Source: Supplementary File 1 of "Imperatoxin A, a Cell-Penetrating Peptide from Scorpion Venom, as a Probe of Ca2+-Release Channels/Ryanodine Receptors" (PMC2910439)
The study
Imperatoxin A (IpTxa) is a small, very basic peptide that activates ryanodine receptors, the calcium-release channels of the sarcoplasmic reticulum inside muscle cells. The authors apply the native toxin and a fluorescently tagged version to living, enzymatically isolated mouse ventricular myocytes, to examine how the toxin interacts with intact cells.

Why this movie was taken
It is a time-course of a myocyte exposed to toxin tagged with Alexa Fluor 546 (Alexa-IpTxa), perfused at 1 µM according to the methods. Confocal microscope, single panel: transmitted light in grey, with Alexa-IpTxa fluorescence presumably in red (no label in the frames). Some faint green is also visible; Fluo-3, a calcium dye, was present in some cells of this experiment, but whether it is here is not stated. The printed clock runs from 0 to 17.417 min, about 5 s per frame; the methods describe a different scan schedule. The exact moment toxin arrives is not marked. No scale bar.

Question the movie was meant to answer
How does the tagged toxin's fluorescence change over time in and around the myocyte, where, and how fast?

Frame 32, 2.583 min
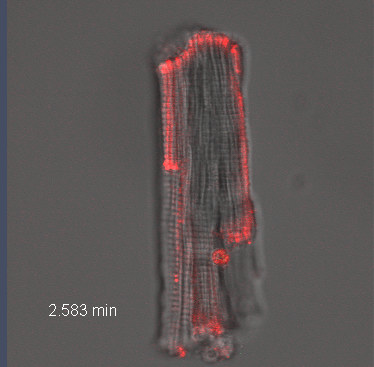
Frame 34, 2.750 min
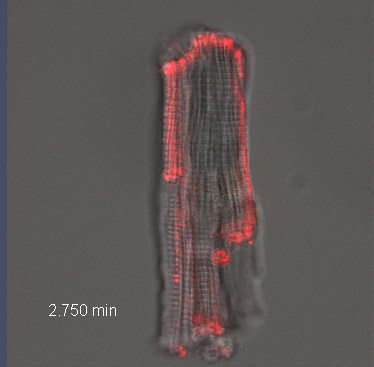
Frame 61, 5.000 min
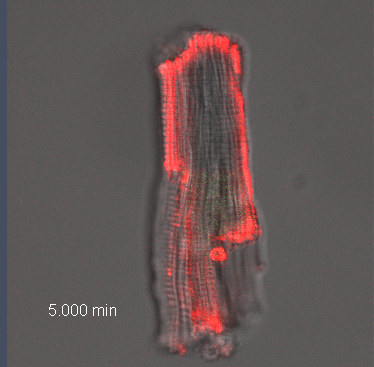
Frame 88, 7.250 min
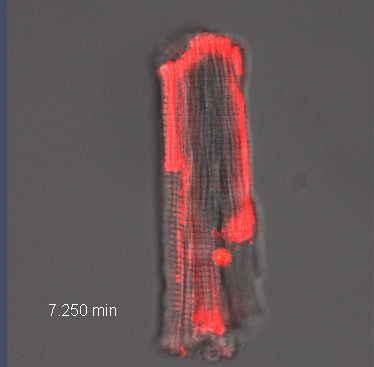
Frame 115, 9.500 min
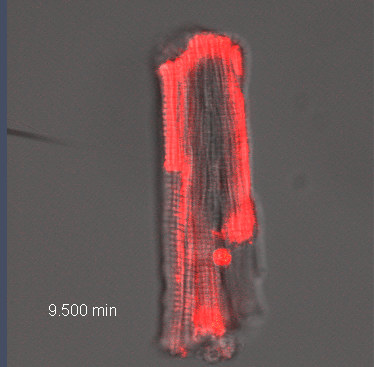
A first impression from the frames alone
Neighbouring bath-facing edges stain almost all-or-none, which simple charge attraction does not predict. Frames: the upper left strip is stained by frame 18 and later saturates, but below its step the outer edge of the striated lower strip stays pale through frame 198. The lower right lobe also lacks a bright rim. The notes explain early binding by attraction to negatively charged sarcolemma, yet these edges share the same bath. Inference: the pieces may be different cells, with only some leaky or carrying a binding or uptake site. The main rival is optical: transmitted light shows structures at all depths, while confocal fluorescence shows one plane. The lower left strip also shows little presumed Fluo-3, so it may simply lie outside that plane.

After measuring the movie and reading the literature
Pale heart-cell edges probably missed by optical slice
In one preparation of living mouse heart muscle, two edges look almost unstained by a fluorescent scorpion toxin, but they also lack the calcium dye and one of them still contracts, so they more likely lie outside the thin optical slice than refuse the toxin, though depth was never measured.

The first reader saw that edges of one preparation, facing the same bath, stain very differently. The contrast is real: at frame 18 the upper-left edge reads 27 against 3 for the lower-left edge, and at frame 198 132 against 24; the outer lower-right lobe is 9 while the right flank is 167. The step is visible before saturation spreads. It is not all-or-none: red climbs smoothly towards the axis and both pale pieces gain some signal.

What cannot be tested comes first: there is no z-stack, membrane dye or integrity dye, so neither depth nor leakiness was measured, and there is one preparation only.

The biological reading, that some pieces bind toxin and others do not, needs the pale edges to be in the imaged slice. A second colour gives a partial test. Green flares travel with contraction waves and fit Fluo-3, which the Figure 7C caption reports in this cell. The lower-left edge shows a clear green rise in 0 of 34 lower-wave frames and the lobe in 0 of 34, while the upper-left edge does in 21 of 29 upper-wave frames. In the lower half, early green and late red maps agree (rho 0.87). A difference in toxin binding alone would not remove a calcium dye loaded beforehand.

The pale strip also contracts. Its sarcomere spacing is shortened in 10 of 34 lower-wave frames and in 2 of 151 quiet frames. That fits a live part of the cell, although a passive piece glued to it could be squeezed the same way, and 24 wave frames show no marked shortening.

Some results go against the optical reading. Early in the movie, before red could add colour noise, the upper-left edge passes the green threshold in only 3 of 7 frames, and Figure 7C shows little green in its outer part although it later turns bright red. So lack of green is an imperfect sign of being outside the slice. Part of the pale strip has crisp striations, and the inner lower strip is red but weakly green. The lobe, by contrast, looks out of focus.

I therefore hold the optical explanation at about 65%, a separate poorly loaded cell at about 20%, and a true local difference in binding at about 8%. The paper prints the pattern in Figure 7C,D without comment, and Figure 8 leaves these edges out. I found no report of edge-selective calcin staining. The lesson is limited: in this cell, these pale edges cannot serve as evidence against charge-driven binding.

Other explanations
(a) A separate cell or piece, in the slice but poorly loaded with Fluo-3 and refusing toxin: about 20%. For: step resembles a cell end; both dyes missing; crisp striations. Against: wave-timed shortening in 10 of 34 lower-wave frames vs 2 of 151 quiet, though squeezing of an attached passive neighbour would also do this. (b) Same cell, truly lower binding or entry on these surfaces (glycocalyx, charge, T-tubule access): about 8%. Against: does not explain missing green; but Figure 7C shows green is a weak edge marker. (c) Leaky red pieces versus intact pale pieces: about 4%. The red body holds Fluo-3 and keeps making waves and contracting to the last frames, so it is not grossly leaky; no integrity dye was used, so small damage is untested. (d) Contact with the coverslip or local flow: about 3%, untested. (e) Compression or saturation: does not make the step, which is visible at frames 18-48, but exaggerates the late contrast. Test that failed to decide: red in the pale areas rises during contraction (strip 34.8 vs 18.6, lobe 21.2 vs 16.1 at frame 196), but 4-7 px in-plane shifts confound it as evidence of a depth change.

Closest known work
Nearest: PMC2910439 (opened), the source, which prints the pattern in Figure 7C,D without discussing it; what this check adds is only the two-dye comparison and the sarcomere timing in the same cell. PMC7919042 (opened, passages): review citing the source for entry of Alexa-IpTxa into myocytes; no uneven edges in the passages read. PMC3816693 (opened, passages): maurocalcine-derived peptides entering glioma cells by confocal; no edge-by-edge result in the passages read. PMC4034016 (opened, passages): review of CPP uptake; no myocyte edge data in the passages read. PMC7794472 (not opened, abstract opening only): membrane curvature and direct CPP entry. The depth mismatch between transmitted and confocal images is established microscopy knowledge; the one search for it gave no dedicated paper. Nothing biological is left as new.

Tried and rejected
Whole-window phase correlation of the lower strip jumped by multiples of the striation period (e.g. -47 px), so it was replaced by local striation spacing. Transient red rises in pale areas during contraction were not used as depth evidence because the strip also moves sideways. First registration script failed. The first report's wording that the missing green has 'nearly the same map' as the missing red was narrowed to the lower half after a check and the enlarged Figure 7C. Searches returned no report of edge-selective calcin staining in myocytes.

